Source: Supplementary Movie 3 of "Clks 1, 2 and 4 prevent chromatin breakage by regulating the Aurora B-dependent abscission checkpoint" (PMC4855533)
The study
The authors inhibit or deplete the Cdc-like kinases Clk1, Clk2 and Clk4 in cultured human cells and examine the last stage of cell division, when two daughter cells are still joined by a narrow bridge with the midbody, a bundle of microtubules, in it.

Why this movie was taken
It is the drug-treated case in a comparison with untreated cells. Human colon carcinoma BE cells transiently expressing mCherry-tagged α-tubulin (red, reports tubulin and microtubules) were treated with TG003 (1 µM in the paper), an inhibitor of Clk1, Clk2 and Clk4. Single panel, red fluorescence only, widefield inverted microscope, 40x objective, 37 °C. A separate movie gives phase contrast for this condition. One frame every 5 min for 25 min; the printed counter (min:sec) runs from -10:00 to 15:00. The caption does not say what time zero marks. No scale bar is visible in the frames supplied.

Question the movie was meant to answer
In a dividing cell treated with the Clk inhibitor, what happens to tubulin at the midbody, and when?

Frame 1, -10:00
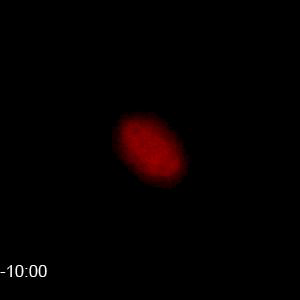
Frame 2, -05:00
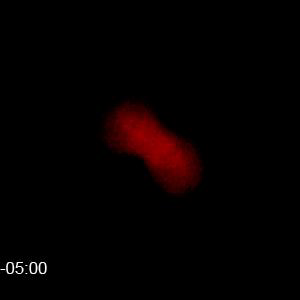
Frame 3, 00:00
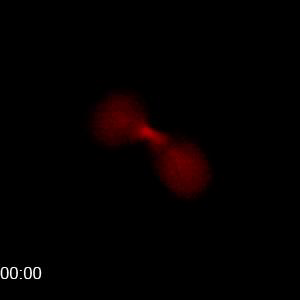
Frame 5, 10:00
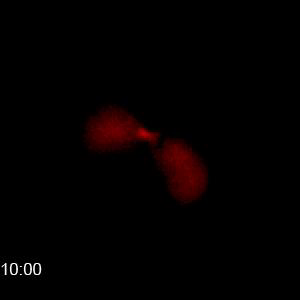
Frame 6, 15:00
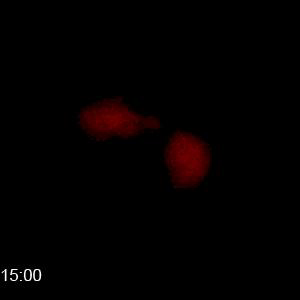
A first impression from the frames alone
The dense midbody tubulin lasts only about 10 to 20 minutes and is lost in two steps. The mCherry-α-tubulin rod is absent from the broad waist at -05:00 and present at 00:00. By 10:00 it is shortened and nearly detached from one sister, and by 15:00 no dense rod is left. Frame sampling therefore puts its lifetime between 10 and 20 min. In other human cell lines the bridge often lasts an hour or more. According to the earlier notes, the companion untreated BE cell keeps a rod through 15:00 and loses it by 30:00. The part of the rod next to one daughter was still brighter than that body at 10:00, after the other part had gone. This suggests sequential local disassembly rather than uniform fading. The inference is that Clk inhibition removes something that holds the bundle together or delays its clearance, possibly Aurora B signalling. An alternative is that the bundle is poorly crosslinked from the start and collapses without a normal ESCRT-III and spastin cut. One cell per condition cannot decide between these.

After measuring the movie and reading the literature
Drug-treated cell loses its bridge bundle early
In one dividing cell given a Clk inhibitor, the dense microtubule bundle joining the two daughters lasted less than 20 minutes, parting from one daughter before the rest disappeared; the source paper already reports the shortened lifetime, and parting on one side first is known in other human cells.

As human cells finish dividing, the daughters stay joined by a thin bridge holding a dense microtubule bundle, the midbody. Clearing it is part of abscission, a step that Aurora B kinase delays. The first reader saw, in one cell treated with the Clk inhibitor TG003, a bundle that lasted 10 to 20 minutes and went in two steps.

Untested first: no cutting-machinery or membrane marker was filmed, and there is no second treated tubulin movie. Cause and mechanism cannot be settled here.

What is seen, in 1 of 1 treated cell, holds. The rod is absent at -05:00, present at 00:00, 05:00 and 10:00, and gone at 15:00. Relative to the daughter bodies its peak is 2.05, 2.04, 1.81, then 0.44. A gap opens on one side: brightness toward the lower daughter falls to 0.73, 0.57 and 0.20 of body level, while the other side stays at 0.85, 0.88 and 0.79.

Several results narrow this. Shortening is one-sided only in the first five minutes; afterwards both arms shorten alike. Steady peak brightness depends on smoothing. The two steps are two sampled states. At 10:00 a faint link remains. Compression blocks and a clipped background make gap width and depth unreliable. The untreated cell also has a one-sided low point, though shallower, and on a strict threshold its rod outlasts the treated one by only about one frame, though by eye it persists to about 25 min. This pair alone would not establish a shorter lifetime.

The source paper does. It gives 35±5 min in 9 control cells and 18±3 min in 8 treated cells, P<0.001, and Figure 1a prints this very cell, marking disassembly at 15 min. Lost Aurora B signalling is the authors' own model, backed by phosphomimetic rescue of midbody frequency (Fig 3d,e). Dominant-negative Vps4 blocks chromatin breakage under TG003 (Fig 4c), which favours the usual cutting route, though it was tested on chromatin bridges, not this rod. Figure 3g shows a fixed treated cell with a tubulin bar left beside one daughter.

I found no statement on the order of loss in the text and legends read. But in HeLa cells a first microtubule cut on one side of the midbody, with spastin at the tip of a one-sided cone, is established (PMC10908825).

My reading is early but otherwise ordinary disassembly, about 70%. What remains new is only a frame-by-frame measurement in one cell, so interest is low.

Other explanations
1. Bundle poorly crosslinked from the start, collapsing without a normal ESCRT-III/spastin cut: about 10%. For: large last drop, 1.81 to 0.44 in 5 min. Against: rod starts as bright relative to bodies as control (2.05 against 1.84); fixed TG003 midbodies shown have ordinary tubulin bars and Aurora B on the arms (Supp Fig 2g); Vps4-K173Q result. Decisive test not available.
2. Rod tilts or leaves the focal plane at 15:00: about 12%. For: single-plane widefield, daughters reshape, dim stub remains. Against: body edges not blurred; the paper's 8 treated cells give a similar lifetime.
3. Display, codec or bleaching artefact as the full explanation: about 5%. Block edges and black clipping sharpen the gap and total signal falls, but body medians do not fall (about 82, 96, 91, 97) while the rod peak does.
4. Cell-to-cell variation: likely for any difference in manner of loss between the two filmed cells (1 against 1); not for the shorter lifetime, which the paper shows with 8 against 9 cells.

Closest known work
Nearest: PMC4855533 (source, opened): same cell, lifetime and proposed mechanism; order and side of loss not described in what was read. PMC10908825 (opened, passages): in HeLa, time to the 'first cut of the microtubules on one side of the midbody' is the assay, GFP-spastin gathers at the tip of a one-sided cone, microtubule cut at 70 min in the example, membrane cut later; same one-sided start, different cell line and dye, and no Clk inhibition in the passages read. PMC8699595 (review, opened): ATM, Chk2 or Chmp4c inhibition also speeds abscission or midbody resolution; summarises the Clk result. PMC4284674 (review, opened): ESCRT-III accumulates on one side just before abscission; CHMP1B recruits spastin. PMC6174351 (abstract only): one- or two-sided severing. Left as new: only the per-frame measurement of one-sided loss in one TG003 cell.

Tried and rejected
'Shortens mainly from one end at constant brightness' was my first reading; repeating it with a fixed rod landmark, a body-relative threshold and three smoothing widths kept it only for 00:00 to 05:00, so it was withdrawn for the whole period. Top-hat segmentation kept only for component counts: its control profiles used a neighbouring cell as a daughter. A check control lengths dropped (contaminated by body brightness), and its control frames 7-9 and treated frame 6 peaks lay in a daughter; replaced by checks. Control 30:00 has raised background (18.6), subtracted in a check but not in a check. Stub end and gap width rejected as measurements (codec blocks). Phase movies do not resolve membrane separation. LAP2b Movie 7 not accepted as a repeat.

